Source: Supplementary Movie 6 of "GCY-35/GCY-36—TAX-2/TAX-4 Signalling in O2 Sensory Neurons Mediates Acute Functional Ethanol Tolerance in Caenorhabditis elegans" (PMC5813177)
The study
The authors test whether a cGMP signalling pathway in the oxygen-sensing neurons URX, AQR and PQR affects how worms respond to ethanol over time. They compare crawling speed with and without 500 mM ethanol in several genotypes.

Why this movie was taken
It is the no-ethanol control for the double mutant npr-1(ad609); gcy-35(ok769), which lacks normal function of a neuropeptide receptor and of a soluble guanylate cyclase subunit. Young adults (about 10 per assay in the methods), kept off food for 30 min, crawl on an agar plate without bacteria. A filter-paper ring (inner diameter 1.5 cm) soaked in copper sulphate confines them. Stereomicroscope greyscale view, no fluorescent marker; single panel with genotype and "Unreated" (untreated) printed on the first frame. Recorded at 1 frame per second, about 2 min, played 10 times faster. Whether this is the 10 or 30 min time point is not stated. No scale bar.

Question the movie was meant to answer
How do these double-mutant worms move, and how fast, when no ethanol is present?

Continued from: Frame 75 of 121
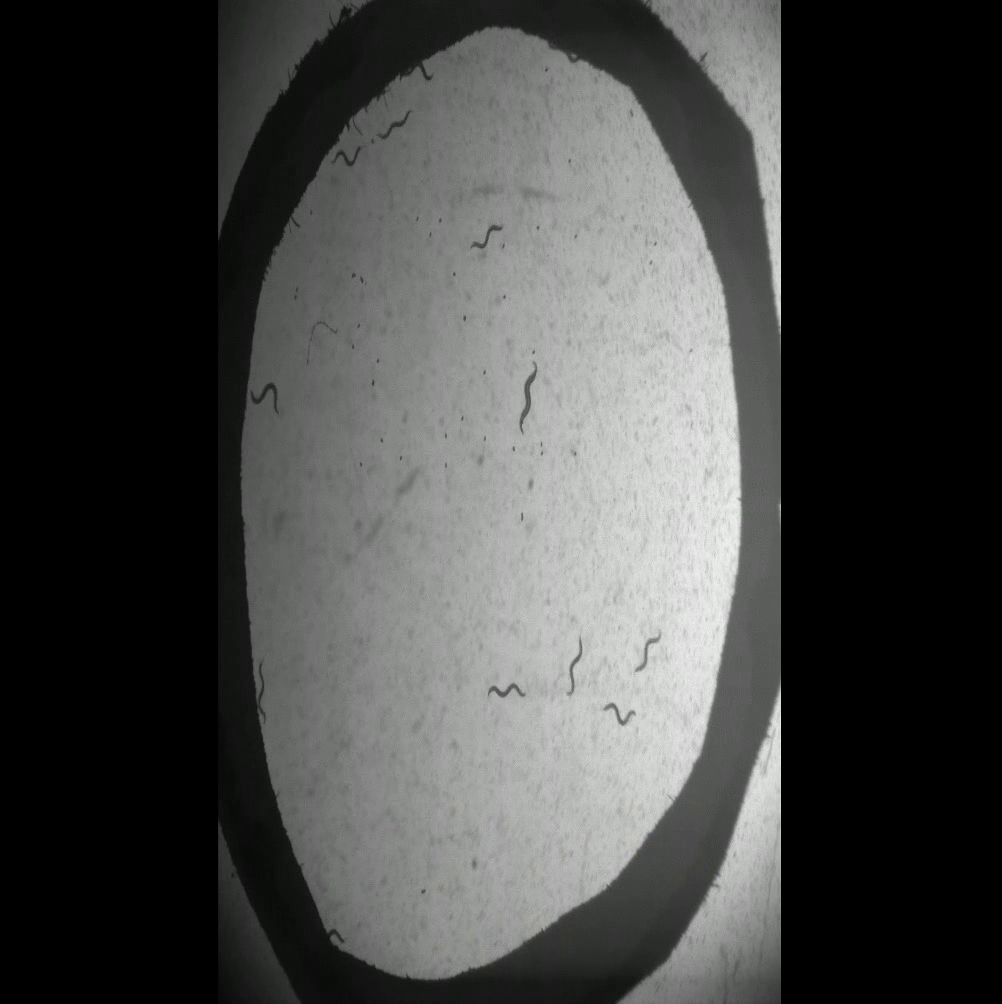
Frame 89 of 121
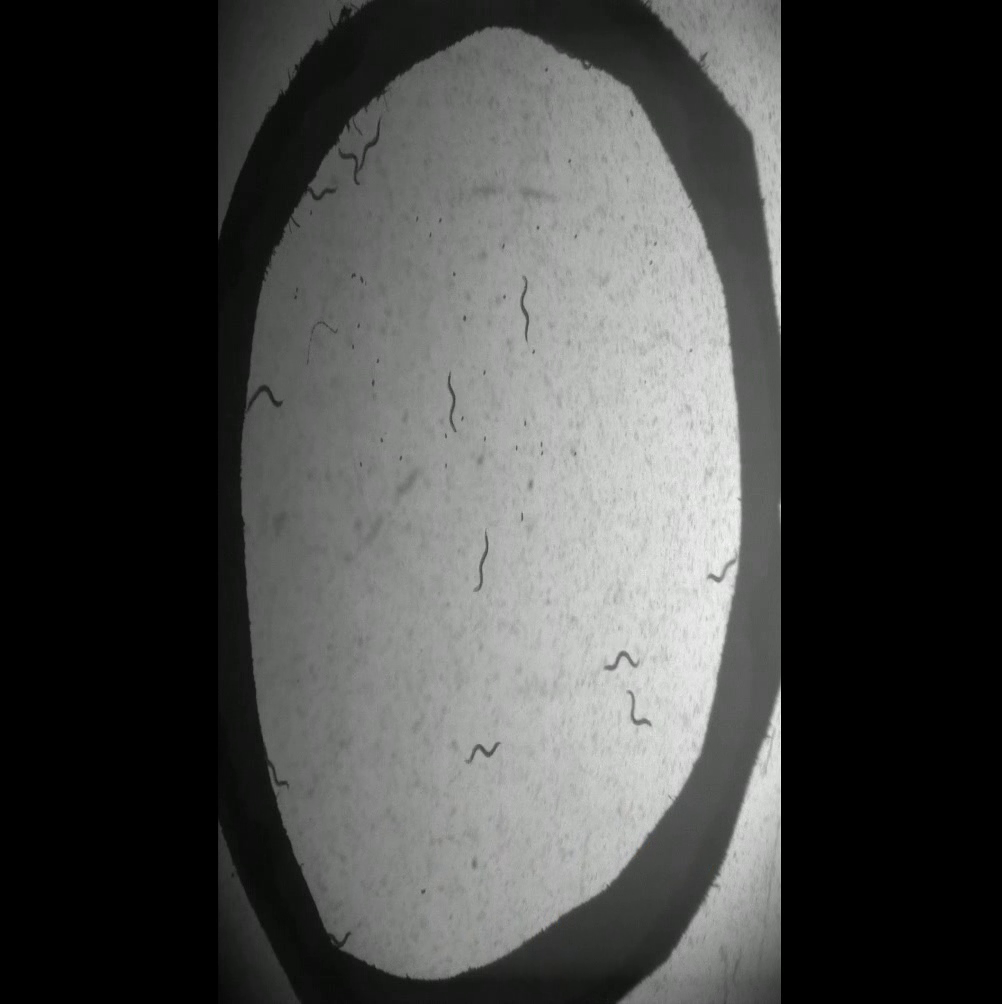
The double mutants sustain forward crawling, and a worm slowed by contact resumes without a turn. The head-on mid-arena pair slide apart within about five seconds: one continues at about 0.21 mm/s (same ring assumption), while the slow worm creeps on at about 0.09 mm/s, the pace it had before the meeting. Its low speed is therefore a trait of this individual rather than a touch response. The sideways-bending worm curves smoothly onto a new course at about 0.2 mm/s.

In the lower arena, two worms cross closely without stopping and keep 0.22–0.25 mm/s. A third slows roughly 1 mm short of the ring, then backs up and bends sharply. Copper diffusing into the agar could trigger this through ASH, or it may be spontaneous. Yet another approaches the ring at similar speed and stalls only on contact, so the range of avoidance varies.

At the upper rim, two worms tangle for several seconds and part before a third arrives. Movement along the edge probably concentrates encounters there, so this need not mean social aggregation.

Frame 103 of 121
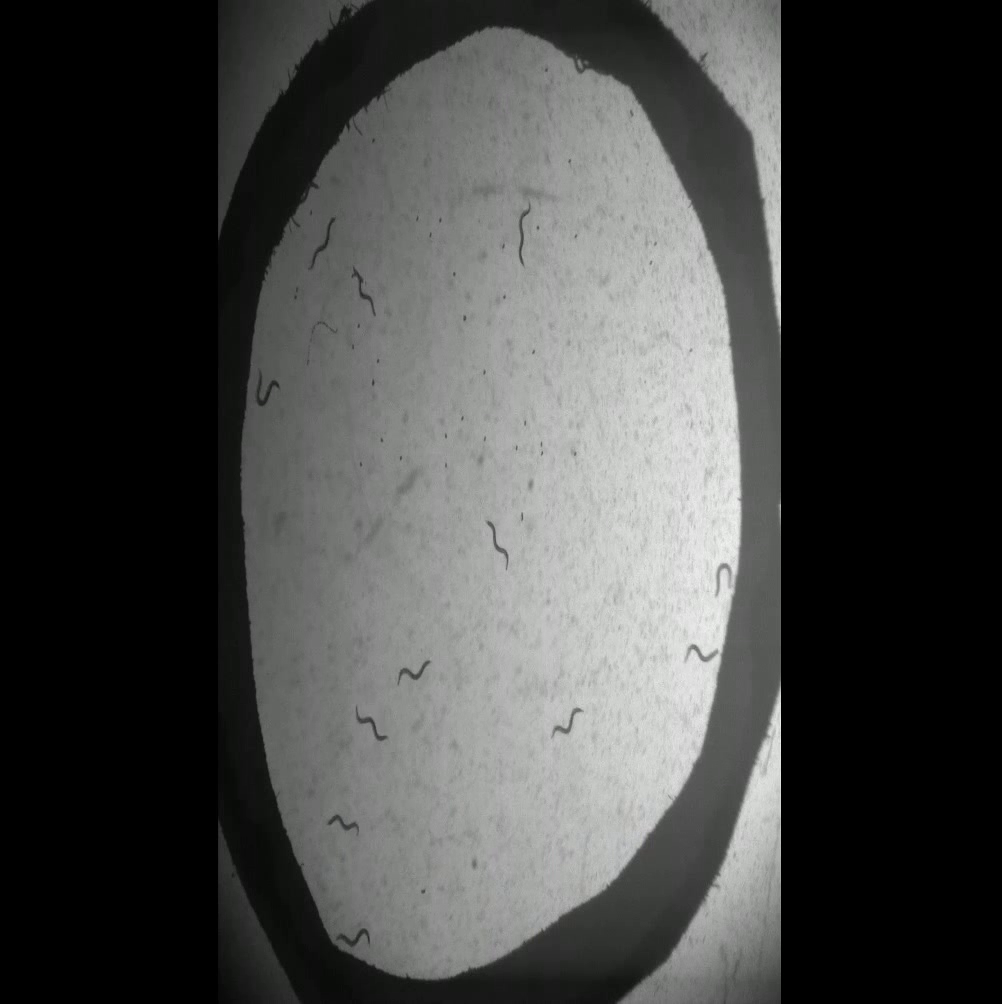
The double mutants complete the full escape sequence, from reversal to a new forward run. The worm that backed up about 1 mm short of the copper folds into a deep hook, opens within a few seconds and crawls inward. This supports an omega turn, in which head and turning motor neurons probably drive one strong bend before the forward circuit takes over again. Another stays with its leading end against the ring for about 8 s more, roughly 10 s in all, then pulls back and arches deeply. A third approaches at normal speed and stalls as its leading end reaches the paper, perhaps starting to reverse.

Away from the rim, runs hold at roughly 0.19–0.25 mm/s (same ring assumption), and one bends gradually without stopping. The slow worm still makes only about 0.09 mm/s with no neighbour nearby, strengthening the individual-difference reading.

In the upper arena, two worms lie along each other, move inward from the ring together for several seconds, then diverge. Their contact outlasts a simple crossing but does not become a clump.

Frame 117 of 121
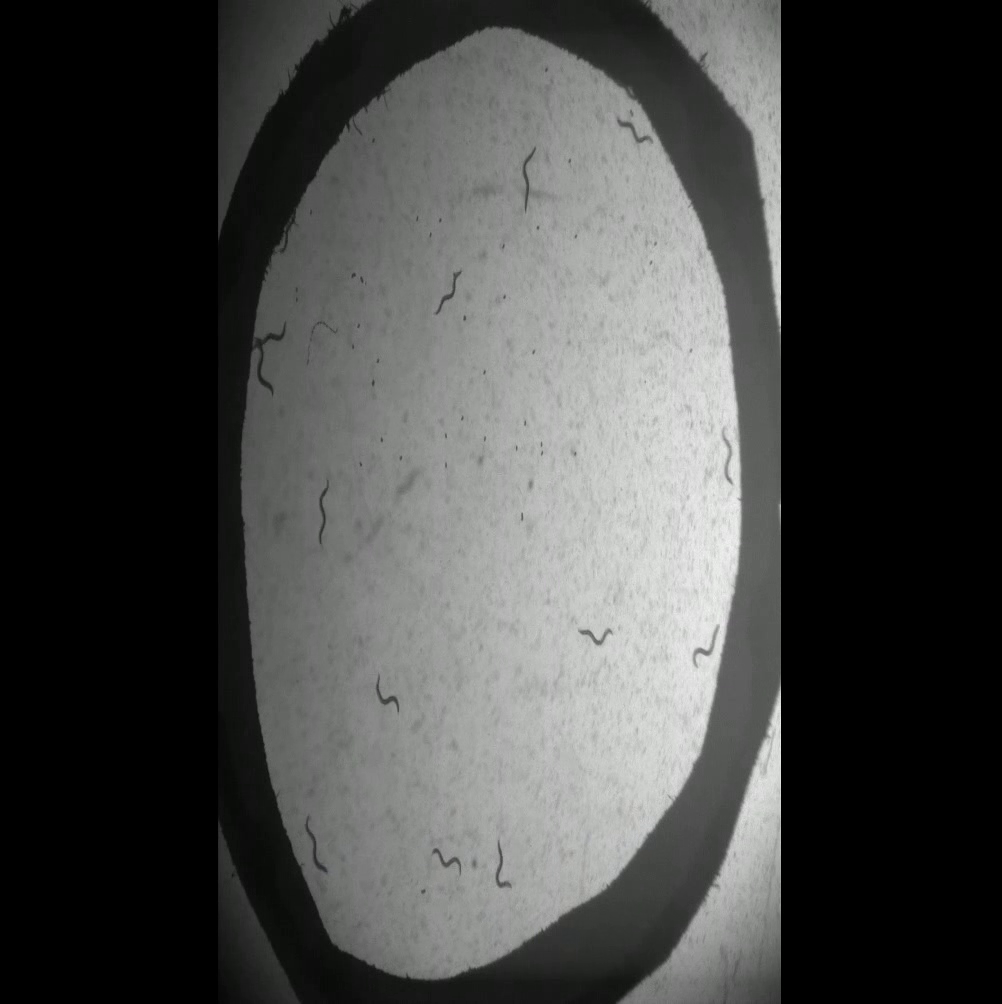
The double mutants still crawl at baseline pace near the end of the recording: four freely moving worms average about 0.21–0.26 mm/s over 14 s (same ring assumption), so none of these shows fatigue without ethanol. Two of the worms bend their courses smoothly. The slow worm in the upper arena gains about 0.9 mm and then stops completely, holding one posture for the last 6 s, so its forward rhythm has paused rather than merely slowed.

A reversal also occurs with no contact seen. A lower-arena worm passes about 0.2 mm behind the tail of a worm curving across its path, crawls on for a few seconds, then backs up nearly 1 mm and hooks sharply. The gap and delay make touch an unlikely trigger. A spontaneous reversal, in which AVA would drive backward motor neurons, fits better, although a chemical cue left by the other worm cannot be excluded.

At the copper ring, the worm that had been pressed to the paper crawls off along the edge, while the one that had just reached it bends deeply, shifts a short way along and stalls again; another leaves the upper rim. The animal that has long bent in place coils into a tight loop for about two seconds, then uncurls along the edge. One of the two that diverged returns and overlaps it, probably because the barrier channels their paths.

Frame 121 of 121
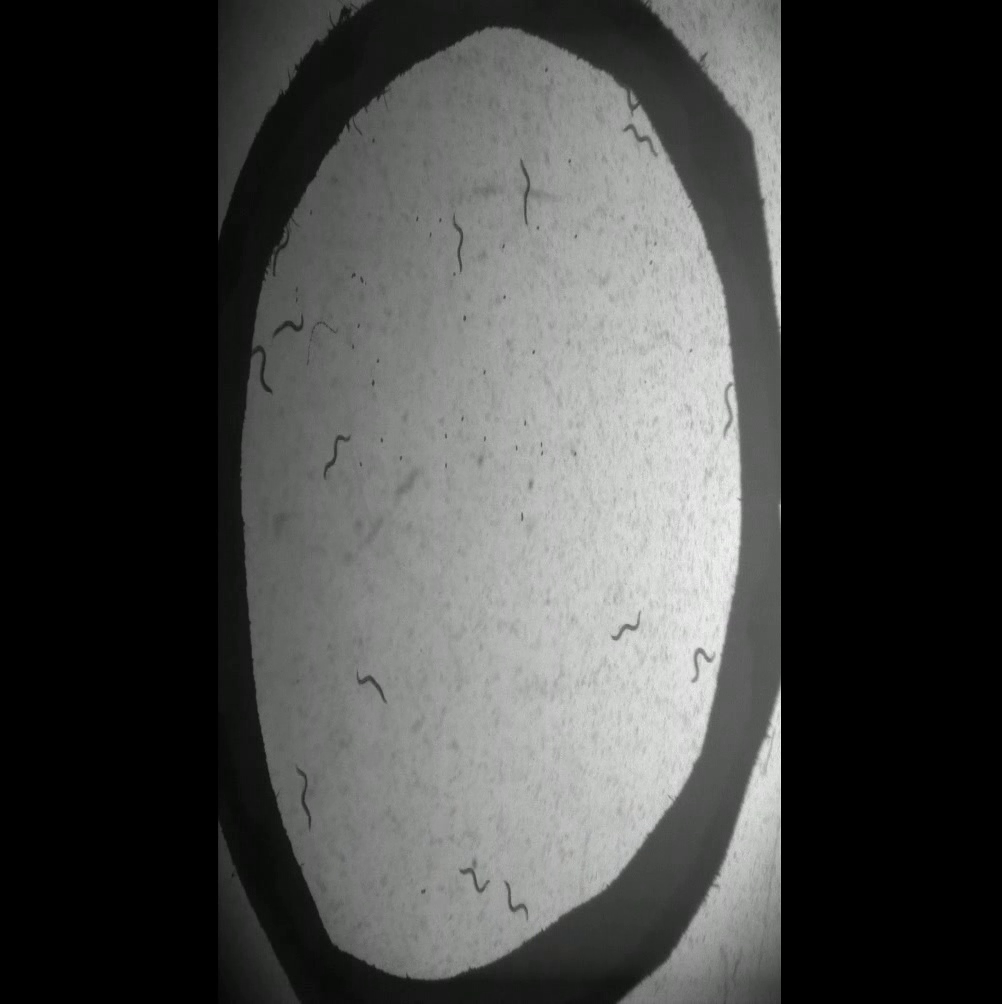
The double mutants end the recording as they began, with a working forward circuit and a baseline pace. Five freely crawling worms cover about 0.8–1.0 mm in 4 s, or 0.2–0.25 mm/s (same ring assumption). All animals seem to pause together mid-interval, but that is a repeated frame. The slow upper worm ends its pause by backing up about 0.2 mm, so even this animal can still switch its motor circuit into reverse.

The hooked lower-arena worm opens and moves off again at about 0.1 mm/s, led by the end that led before it backed up. It thus returns to forward crawling close to its original course, without an omega turn. At the copper rim, the overlapping pair part within a second: one heads inward and the other stays. One worm crawls along the edge, and another emerges from the paper's edge.

Across nearly two minutes, losing NPR-1 and GCY-35 function leaves wave propagation, steering and reorientation intact without ethanol. Whether this speed equals wild type, or changes with ethanol, needs the companion movies.

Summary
Each *npr-1; gcy-35* worm crawls by passing dorsoventral muscle bends along a body that grips the agar. In C. elegans generally, motor neurons and stretch feedback propagate these bends, while command interneurons select forward or backward movement. From about 10 to 120 s (frames 11–121; earlier frames are blank), most worms away from the copper made long forward runs with little visible slip (frames 59–61). Their courses often curved gradually. A looped worm uncurled at 10–16 s, and another reversed about 1 mm from the copper, folded into a deep hook and crawled inward (frames 86–99), fitting omega turns. ASH and AVA probably contribute to copper-triggered reversals, but no neural activity was imaged. Responses at the ring varied: some worms turned before contact, others touched, lingered or disappeared at the paper. Meetings ended within seconds to about ten seconds without a lasting clump. Two reversals away from the rim began with no contact seen (frames 42–45 and 111–117). Near the end, free crawlers still moved at close to baseline pace: their median was about 0.22 mm/s in the first third and 0.21 in the last, well within the spread.

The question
Without ethanol, these double mutants crawl by coordinated undulation, mostly forward, with occasional reversals and deep turns. Most free crawlers cover roughly 0.19–0.27 mm/s, but one slow worm made about 0.08–0.1 mm/s for most of the recording, and rim animals often made little progress. The speeds assume a round 1.5 cm ring in a stretched image; the worms then measure about 1.05–1.1 mm, as expected for young adults, which supports the scale. Repeated frames cause apparent pauses, but averages over 10 s or more are little affected. Measured the same way in the paper's companion movies, free crawlers have a median of 0.21 mm/s here, 0.20 in untreated wild type, 0.22 in untreated *npr-1* and about 0.03 in ethanol-treated double mutants. Baseline crawling off food is thus similar across these genotypes, and ethanol slows this one severely. Each value comes from one plate, and the exposure time point is unstated. Other work reports that URX, AQR and PQR do not respond to oxygen changes in *gcy-35; npr-1* mutants (PMC4440410), so ordinary crawling off food does not appear to need that response.

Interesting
First, one rim worm stayed at one spot and kept bending for about 95 s (frames 11–104), withdrawing slightly and returning, before coiling into a tight loop at 106–107; even then it only stretched out along the edge. Copper toxicity, trapping by wet fibres, or failed avoidance could explain this. I am confident of the lingering, not its cause. Compare copper-free wet rings, copper doses and ASH-ablated worms.

Second, copper avoidance range varied: one worm reversed about 1 mm away, while others turned only after contact, one after about 10 s against the paper (frames 86–103). Uneven copper diffusion or differing ASH sensitivity could explain this; the early reversal may also be spontaneous. Confidence is moderate. Map copper in the agar and image ASH calcium in freely moving worms.

Third, one worm was slow from the first frames to the last, before, during and after its encounters. It then stopped for about 7 s and backed up (frames 111–121). Its bends travelled along the body at about half the usual rate, while its advance per wave was similar to the others', so it was slow through a slower wave rather than slipping. Age, injury or internal state could cause this. Confidence in the lasting difference is high, though it is one animal. Track marked, age-matched worms repeatedly, measuring bend frequency and slip in mutants and wild type.

